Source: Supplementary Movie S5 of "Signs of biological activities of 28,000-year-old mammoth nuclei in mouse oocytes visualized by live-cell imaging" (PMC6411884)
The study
The authors inject nucleus-like structures from muscle of a 28,000-year-old permafrost woolly mammoth (Yuka) into living mouse metaphase II oocytes and film them. The oocytes keep their own metaphase II chromosomes, so each contains mouse chromosomes and an injected mammoth nucleus; neither is labelled in the frames.

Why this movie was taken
To follow DNA double-strand breaks after injection, before chemical activation of the oocyte. Oocytes received Alexa488-labelled Fab against phosphorylated histone H2A.X (pH2AX, green; a double-strand break marker) and H2B-mCherry mRNA (H2B, red; chromatin, also used for normalisation). Columns: pH2AX, H2B, merge. Rows: two examples, with the authors' labels "Strong" (top) and "Weak" (bottom). Spinning disk confocal, 51 planes 2 µm apart, every 4–5 min. Clock in h:min from the start of imaging, 00:00 to 03:00 in the top row; the bottom row is blank in the last frame. No scale bar.

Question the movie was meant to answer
How do the pH2AX and H2B signals on the injected nucleus behave over time, and do they differ between the two examples?

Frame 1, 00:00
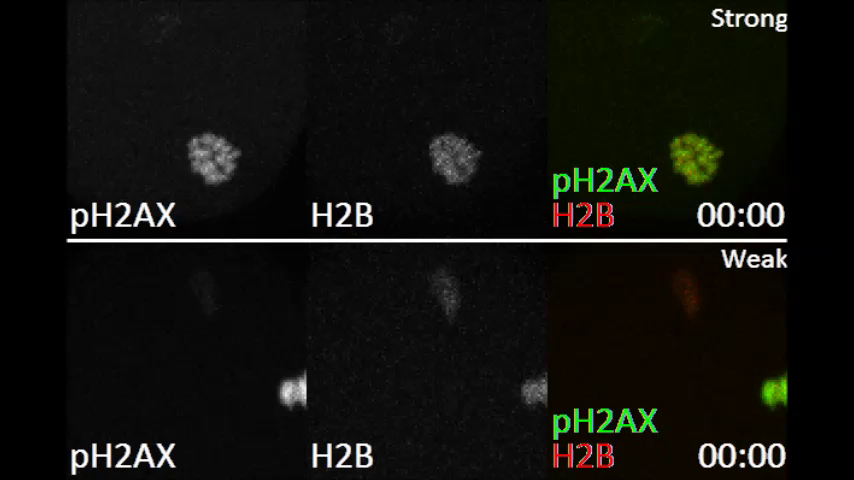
Each mouse oocyte is arrested at metaphase II, with high CDK1 activity holding its own condensed chromosomes on a spindle near the cortex until activation. Its cytoplasm also contains histones, chaperones and repair enzymes that can remodel a foreign nucleus, as they normally do sperm chromatin. When DNA breaks, ATM-family kinases phosphorylate H2A.X around the break, and the labelled Fab binds that mark. H2B-mCherry, translated by the oocyte, reports chromatin that has taken up new histone. The experiment asks whether 28,000-year-old chromatin can receive mouse H2B, and whether its damage mark rises, holds or falls.

Both oocytes already contain two separate chromatin masses. In the "Strong" oocyte, a lobed cluster near the cell edge carries H2B and pH2AX; its lumpy, chromosome-like texture and position suggest the mouse metaphase II chromosomes seen end-on. A very faint patch deeper in the cell is probably the mammoth nucleus, with pH2AX slightly above background and barely any H2B. In the "Weak" oocyte, the elongated structure, probably mammoth, has clear H2B but little pH2AX, while a pH2AX-rich mass, cut off by the field edge, is probably mouse. Bright pH2AX on mouse chromosomes need not mean breaks, because H2A.X is also phosphorylated during M phase in other cells. These identities remain provisional without a species label.

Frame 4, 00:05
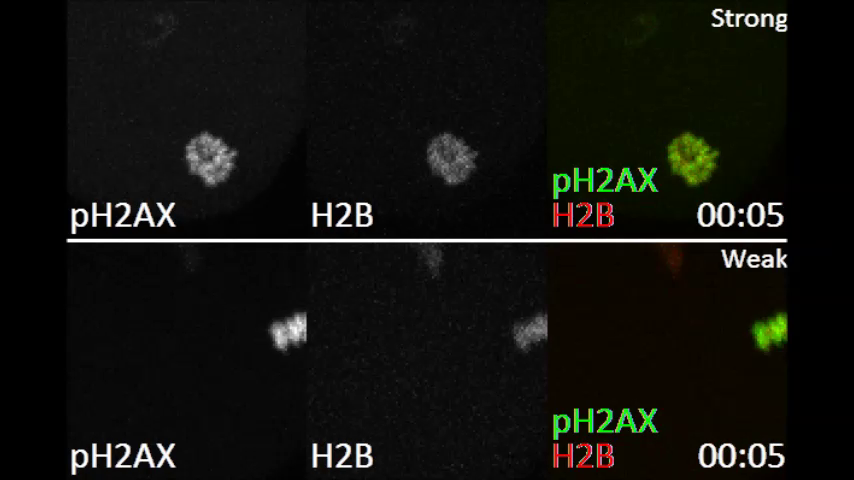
Neither oocyte has clearly changed the damage mark on its putative mammoth chromatin in these five minutes. In the "Strong" oocyte, the chromosome cluster near the cortex now has a darker centre, in both pH2AX and H2B. Metaphase II chromosomes often form such a ring around the spindle axis when seen end-on, which strengthens its identification as mouse. The faint deeper patch is slightly easier to make out, as a curved outline in pH2AX with only a trace of H2B. That could be the start of Fab binding at its periphery, but a small change in tilt or focus could do the same.

In the "Weak" oocyte, both chromatin masses move the same way by roughly similar distances, so the whole cell has probably shifted or rolled, rather than a spindle carrying chromosomes. The elongated structure, now cut off by the field edge, still carries H2B with little pH2AX. The pH2AX-rich mass now shows more of its length, with lobes that fit a metaphase plate seen from the side.

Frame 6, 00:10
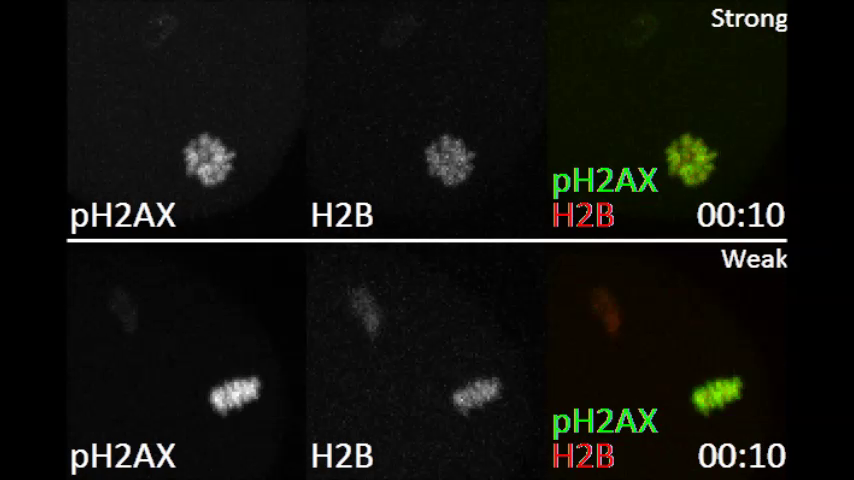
The "Weak" oocyte now shows both chromatin masses whole, and they clearly behave differently in the same cytoplasm. The pH2AX-rich mass is a compact, lobed bar near the now-visible cell edge, as expected for a mouse metaphase II plate seen side-on, so its identification is firmer. The deeper, tapered structure, probably mammoth, carries diffuse H2B along its length but only faint pH2AX. It has therefore probably taken up mouse H2B while keeping a low damage mark. It shows no separate chromosomes, whereas metaphase cytoplasm often condenses fresh somatic nuclei. Both masses again moved together, so the cell shifted or rolled.

In the "Strong" oocyte, the mouse cluster's dark centre has mostly closed into packed lobes, more likely through tilt or focus than chromosome rearrangement. The putative mammoth nucleus remains a weak pH2AX outline with a dim oval of H2B. The repeated outline supports a real peripheral signal, but not yet a rise in damage marking.

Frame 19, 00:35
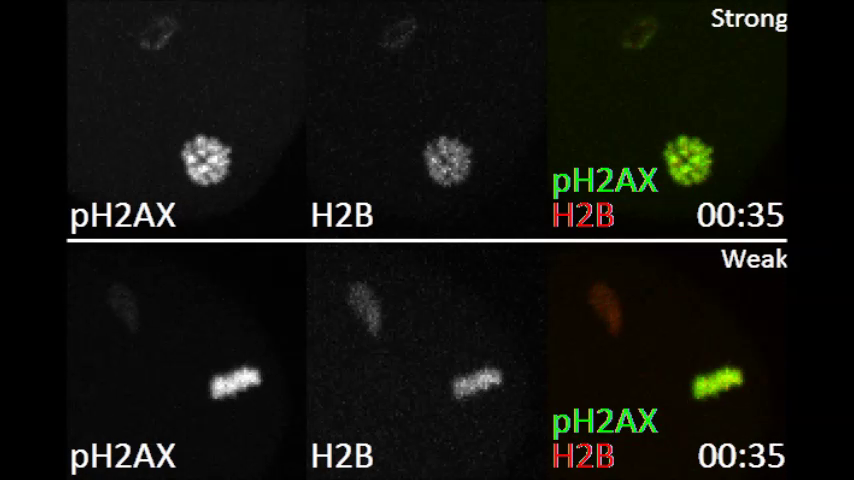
The putative mammoth nucleus in the "Strong" oocyte is gaining both signals together: pH2AX and H2B each roughly double over these 25 minutes, so their ratio hardly moves. The weak pH2AX outline becomes a clearer oval rim around a darker interior, about twice as strong on the flank facing the mouse chromosomes, and H2B strengthens along much the same rim. Mouse histone is therefore probably entering the outer chromatin first, or most of the remaining chromatin lies there. Because the two signals rise in step, the extra pH2AX could reflect newly marked breaks, wider access for kinases and Fab, or incorporation of oocyte H2A.X that can then be phosphorylated. It does not prove new breakage.

The "Weak" putative mammoth nucleus gains about a third more H2B and a little pH2AX in proportion, yet its pH2AX stays low, and its body looks slightly broader at one end. That contrast suggests that damage marking depends on the state of each injected nucleus, and not only on Fab supply.

Only the "Strong" mouse chromosomes gain pH2AX, by about a third, with a smaller rise in H2B, so continued Fab binding or M-phase phosphorylation may contribute there. The "Weak" plate's total pH2AX does not rise. Both plates stay compact, with no sign of anaphase, consistent with continued metaphase II arrest.

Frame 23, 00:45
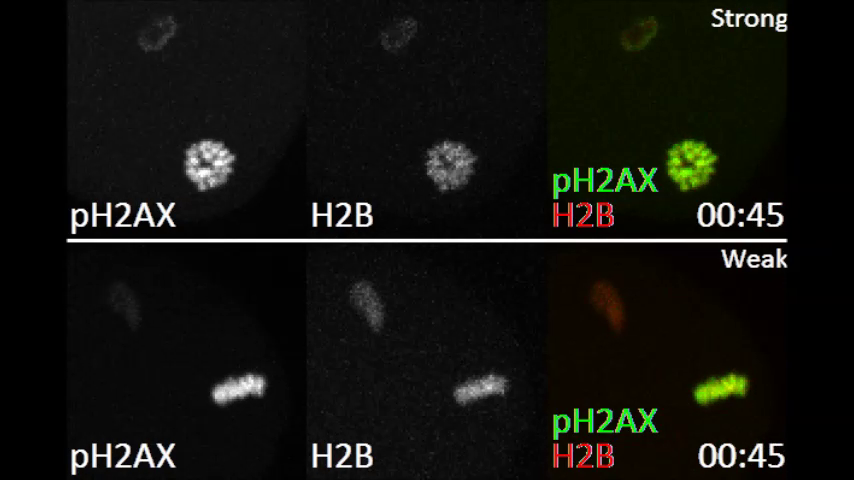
The putative mammoth nucleus in the "Strong" oocyte keeps accumulating both signals slowly: pH2AX and H2B each gain roughly a quarter to a third in ten minutes, in step, on a trend that continues the earlier rise. Its pH2AX-bearing oval rim persists around a darker interior and looks slightly more continuous, with H2B following much the same outline. Because the rim has lasted through several time points, it probably reflects where accessible or remaining chromatin lies. With no gain of pH2AX over H2B, the rise is explained as well by growing histone content or access as by new breaks.

The "Weak" putative mammoth nucleus keeps diffuse H2B and faint pH2AX, both within about a tenth of their earlier level, so it shows neither delayed strong marking nor loss of an existing mark.

The mouse chromosomes remain in a ring seen end-on and a bar seen side-on. The bar looks slightly longer and more lobed, probably because the plate tilted, and no chromosome sets separate, consistent with continued metaphase II arrest.

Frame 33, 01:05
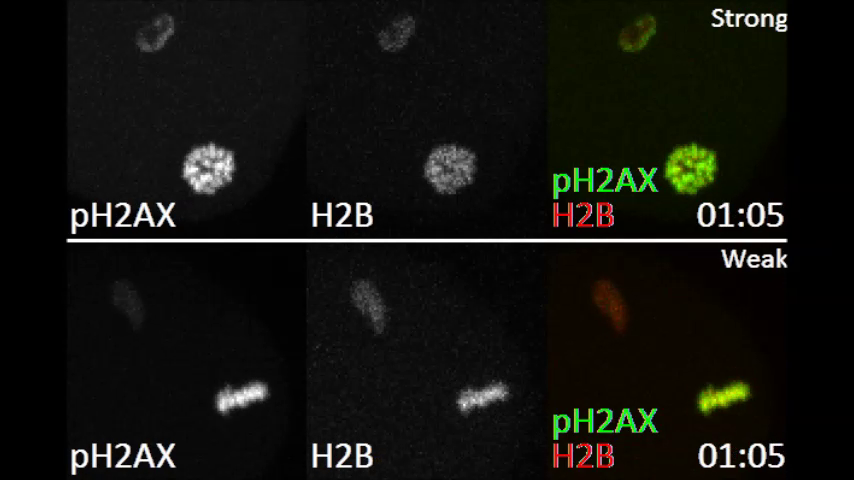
The putative mammoth nucleus in the "Strong" oocyte is taking on the damage mark and mouse histone at the same pace: pH2AX and H2B both rise by about 70% in twenty minutes, so pH2AX relative to H2B is almost unchanged. The simplest reading is chromatin that is opening and loading oocyte histones, including H2A.X that kinases then phosphorylate. Newly marked breaks, ancient breaks becoming accessible, or slow Fab binding could add to the pH2AX, but none is needed to explain a gain that H2B matches. The interior stays darker and the flank facing the mouse chromosomes stays about twice as marked as the opposite one, so access or damage differs across the nucleus. No fall suggests that repair is clearing the mark.

The "Weak" putative mammoth nucleus still carries diffuse H2B and faint pH2AX, which has at most edged up. Over an hour in the same kind of cytoplasm has not brought it toward the "Strong" state, which favours a difference in its chromatin or accessibility over mere delay.

The "Weak" mouse plate narrows and shows ragged edges, probably as it turns more exactly side-on. Neither mouse chromosome set separates, so both oocytes appear still arrested in metaphase II.

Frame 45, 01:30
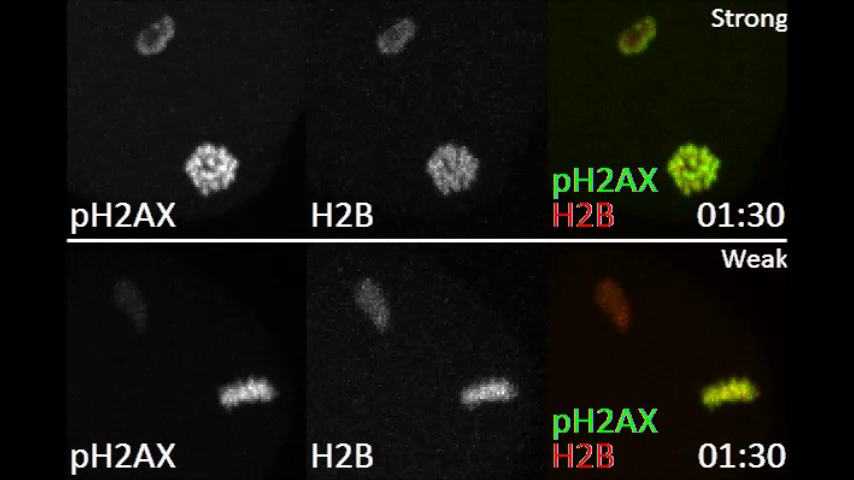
The putative mammoth nucleus in the "Strong" oocyte goes on gaining damage mark and mouse histone together, each by a further 60 to 70% in 25 minutes. Their ratio stays the same, so growing histone content or accessibility could still explain much of the pH2AX gain. The rim persists, and the interior brightens roughly in proportion to it, so the nucleus looks fuller by 01:30 although its pH2AX is no more evenly spread. Nothing suggests net repair.

The "Weak" putative mammoth nucleus keeps its H2B-bearing tapered shape and barely detectable pH2AX, both almost steady, so the difference between the two nuclei holds.

The "Weak" mouse plate swings one way and then partly back while the injected nucleus keeps its orientation, so the spindle is probably swivelling within the cytoplasm. Its pH2AX falls relative to H2B, a ratio that tilt alone should not change; H2B rises slightly while total pH2AX slips, so histone loading with some bleaching or loss of the mark is likely. Neither mouse chromosome set separates, consistent with continued arrest.

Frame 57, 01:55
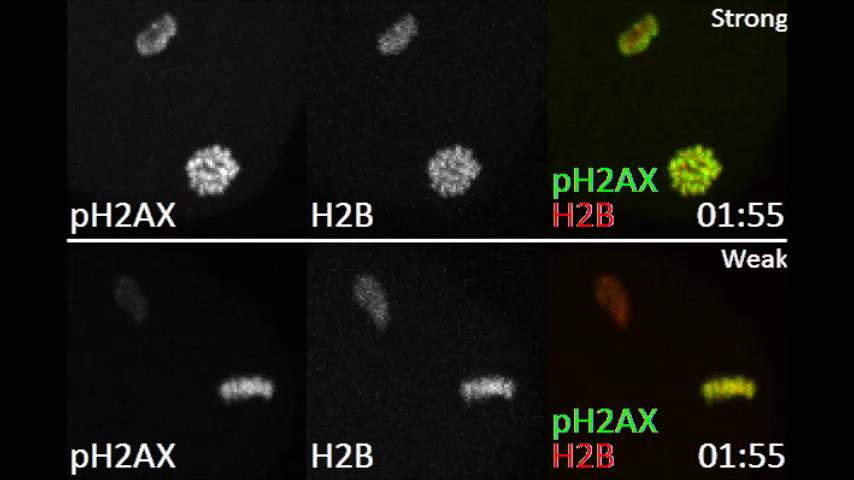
The putative mammoth nucleus in the "Strong" oocyte deepens its damage mark and its mouse histone alike: pH2AX rises by about half and H2B by about two fifths in 25 minutes. Both also fill inward. The interior's pH2AX climbs from about half to three fifths of the brightest rim, and H2B becomes nearly even across the body. Oocyte factors, kinases or Fab are therefore probably reaching deeper chromatin, though a slight tilt could also help fill the centre. Nearly two hours without a fall gives no sign of net repair, although clearance of some marks could be masked by new ones.

The "Weak" putative mammoth nucleus keeps its tapered shape and H2B, with pH2AX still barely visible, so having mouse histone does not by itself bring a strong mark.

The "Weak" mouse plate rocks back and forth and ends turned relative to the injected nucleus, fitting continued spindle swivelling. Both mouse chromosome sets stay together, as expected without activation.

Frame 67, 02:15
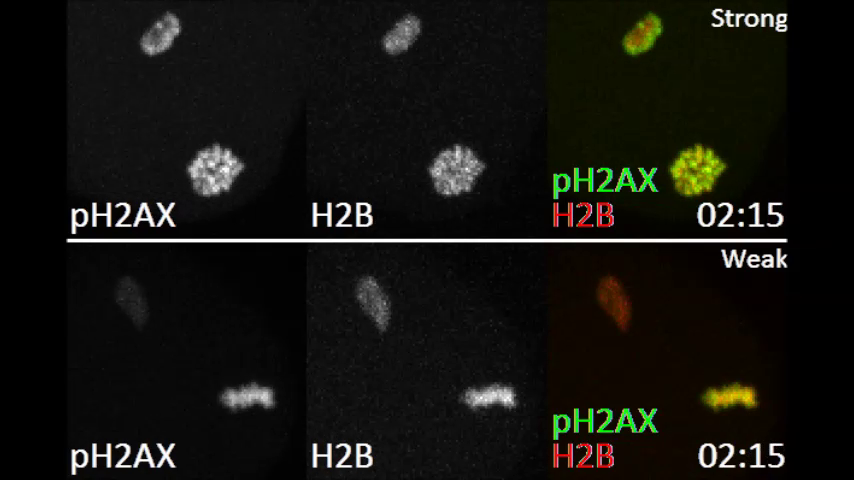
The putative mammoth nucleus in the "Strong" oocyte keeps its damage mark strongest at its periphery while the whole body brightens: pH2AX and H2B both rise by nearly a quarter in twenty minutes. H2B is now even from rim to core, whereas pH2AX in the core reaches only about two thirds of the rim, so the core is relatively rich in H2B. The rim therefore does not simply trace where chromatin remains. The core holds chromatin that has taken up mouse H2B but is less marked, even as marking continues to creep inward. Outer chromatin may carry more breaks, or be easier for kinases or the Fab to reach. The mark does not fall, so there is no sign of net repair.

The "Weak" putative mammoth nucleus keeps its tapered shape and now gains about a fifth in both H2B and pH2AX. The mark stays faint and only keeps pace with histone loading, so this is not a delayed switch to strong marking.

The "Weak" mouse plate rocks again and looks more ragged, probably from tilt. Both mouse chromosome sets remain together, still consistent with metaphase II arrest.

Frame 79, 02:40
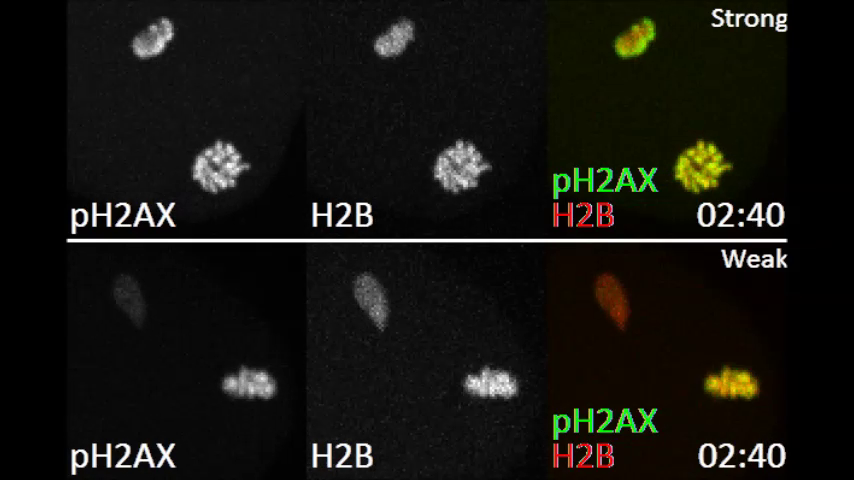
The putative mammoth nucleus in the "Strong" oocyte is still accumulating its damage mark after two and a half hours: pH2AX and H2B each rise by more than a quarter in 25 minutes. The inward spread of pH2AX has stalled, leaving the core at about two thirds of the rim, and the flank facing the mouse chromosomes, stronger since 00:35, pulls slightly further ahead with one end. Such lasting unevenness fits outer chromatin that differs locally in breaks or accessibility, though rotation could also bring a denser side into view. A shallow waist marks both signals, so the body may be slightly indented. With the mark still rising, net repair remains unsupported.

The "Weak" putative mammoth nucleus gains about another fifth in both H2B and its faint pH2AX, so it is still loading histone, but the two nuclei have not converged.

The "Strong" mouse chromosomes now resolve as separate rods with gaps between them, which firmly supports their identification as condensed metaphase chromosomes. The "Weak" mouse plate broadens and reveals individual lobes, probably by tilting, because no two sets move apart as they would in anaphase.

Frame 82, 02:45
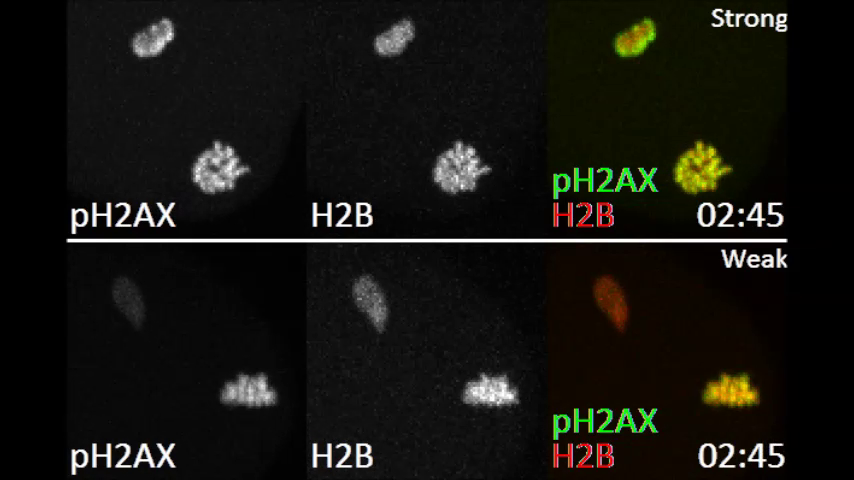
Neither injected nucleus changes its damage state over these five minutes. In the "Strong" oocyte, the putative mammoth nucleus keeps a bright, uneven pH2AX rim around a core that is relatively rich in H2B, so kinase activity and any removal of the mark are either balanced or both slow. The body keeps nearly the same outline, with no measurable change in its shallow waist, so nothing suggests that it bent or relaxed in this time. The "Weak" putative mammoth nucleus keeps its tapered, H2B-bearing body and very faint pH2AX.

The mouse chromosomes are the more mobile chromatin. The "Strong" set again shows a small central gap, with chromosome arms projecting outward, as expected of a metaphase plate seen nearly end-on. The "Weak" plate now shows several projecting arms along one side, probably because it tilted again. Each set stays as one plate, consistent with continued metaphase II arrest.

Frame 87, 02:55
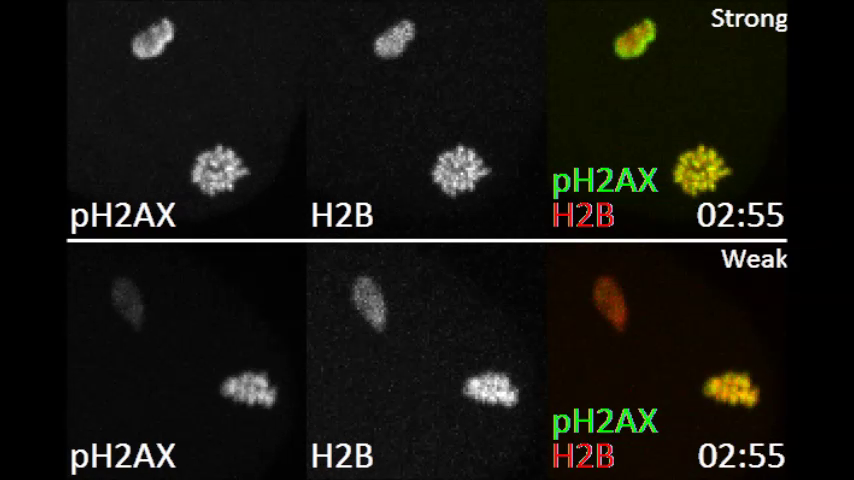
The two injected nuclei stay in different damage states, and because the "Weak" record ends here, its putative mammoth nucleus can be judged over the whole series. It was not static: since 00:10 its H2B and its faint pH2AX each rose about threefold, in step, and its outline grew by about a quarter, so it kept loading mouse histone and may have swelled. Its pH2AX per H2B barely moved and ends below half that of the mouse plate in the same oocyte, whereas the "Strong" injected nucleus slightly exceeds its own mouse plate. The bright mouse plate shows that Fab was available, so the "Weak" chromatin probably has few marked breaks, little phosphorylatable H2A.X, or poor access for kinases or Fab.

The "Strong" putative mammoth nucleus keeps its pH2AX brightest along one flank and end, around an H2B-richer core. H2B gains about a tenth while pH2AX holds or edges up, with no sign of net repair.

The "Weak" mouse plate swivels within five minutes and then holds its slant while the injected nucleus stays put, again pointing to spindle movement. Neither mouse set separates, consistent with continued metaphase II arrest.

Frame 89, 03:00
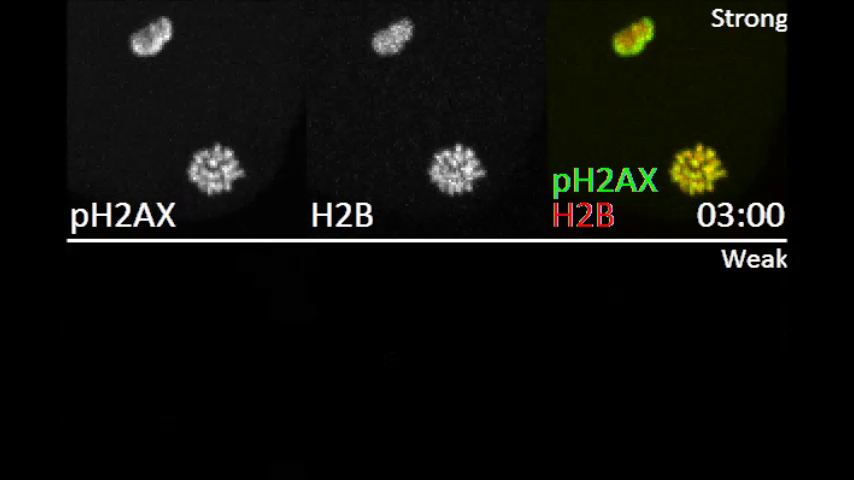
The putative mammoth nucleus in the "Strong" oocyte ends the series still marked as damaged, at its highest level yet. pH2AX stays brightest along its outer chromatin, around a core that is relatively richer in H2B, and both signals edge up slightly in the last five minutes. Over three hours this nucleus went from barely above background to strongly marked, with pH2AX and H2B each rising more than twentyfold and in nearly constant proportion, and with no sustained fall that would suggest net repair. Marking therefore grew with histone loading. Kinases probably marked breaks, old or new, as the chromatin became accessible and took up oocyte H2A.X, but slow Fab binding could have contributed, and ongoing repair could be hidden by new marking.

The "Strong" mouse chromosomes remain one rosette of separate rods, so this oocyte shows no anaphase throughout, consistent with continued metaphase II arrest. Both chromatin masses shift slightly together, so the cell itself probably drifted.

The "Weak" oocyte has no data here; its blank row says nothing about loss of chromatin or damage marking. With one example of each type, the cause of their difference stays open.

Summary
Each metaphase II oocyte appears to expose two chromatin masses to one cytoplasm: its own condensed chromosomes and a putative mammoth nucleus, identified by position and texture. Oocyte factors can load H2B-mCherry onto foreign chromatin, while kinases phosphorylate H2A.X near breaks.

In the "Strong" oocyte, the injected nucleus begins barely above background at 00:00 and shows a rim in both signals by 00:35. Both then climb continuously, more than twentyfold by 03:00, ending with strong, uneven outer pH2AX around an H2B-richer core. In the "Weak" oocyte, the injected nucleus carries H2B from the start. H2B and a faint pH2AX each rise about threefold between 00:10 and 02:55, fastest after 01:55, and its outline grows by about a quarter.

Both mouse sets stay together, rocking or turning without anaphase, as expected before activation. Mammoth chromatin therefore probably accepts mouse histone in both cells, but becomes strongly damage-marked in only one. Neither injected nucleus forms visible separate chromosomes.

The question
Both injected nuclei gain pH2AX and H2B throughout, and in each the two rise in step, so pH2AX normalised to H2B is nearly flat after the first 20 minutes. What differs is its level, several-fold higher in "Strong" in the displayed intensities. Because rows may be scaled differently, comparison with each oocyte's own mouse chromosomes is safer: by 02:55 the "Strong" injected nucleus slightly exceeds its mouse plate in pH2AX per H2B, while the "Weak" one is below half. The bright "Weak" mouse plate makes lack of Fab unlikely. Two cells cannot explain the difference. Neither nucleus shows a sustained fall. Mouse metaphase II oocytes cleared drug-induced pH2AX within about 4 h in other work (PMC6018751), so this movie gives no evidence of net repair, although repair balanced by new marking remains possible.

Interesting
First, the "Strong" nucleus fills unevenly. H2B becomes even from rim to core by 02:15, whereas pH2AX in the core rises from about half to two thirds of the rim between 01:30 and 02:15 and then stalls, and one flank stays 1.5 to 2 times brighter from 00:35 on. Outer chromatin may have more breaks or better access for kinases and Fab. The pattern is secure, its cause uncertain. Fixed nuclei could be permeabilised, stained for pH2AX and DNA, and end-labelled for breaks.

Second, both mouse plates shift toward H2B relative to pH2AX, from about 00:55 in "Strong" and from early on in "Weak". H2B at least doubles in both, so new histone explains most of the shift; "Strong" pH2AX slips only about a tenth after its peak, and the "Weak" fall is confused by tilt. This complicates H2B normalisation. The mouse mark itself may belong to M phase: in the "Weak" oocyte of the companion post-activation movie, it fades as the mouse chromosomes form pronuclei while the injected nucleus keeps most of its own. Yet untreated metaphase II oocytes showed no appreciable pH2AX in other work (PMC6018751). Uninjected oocytes imaged with the same Fab would separate M-phase marking from damage caused by handling.

Third, neither injected nucleus resolves into chromosomes after nearly three hours in metaphase cytoplasm. In the companion spindle movie, an injected elephant nucleus also stays one body while gaining H2B and forming a spindle, so ancient damage need not be the cause; poor condensin loading is a guess. Injecting fresh and deliberately DNA-damaged somatic nuclei, with condensin labelled, would test this.

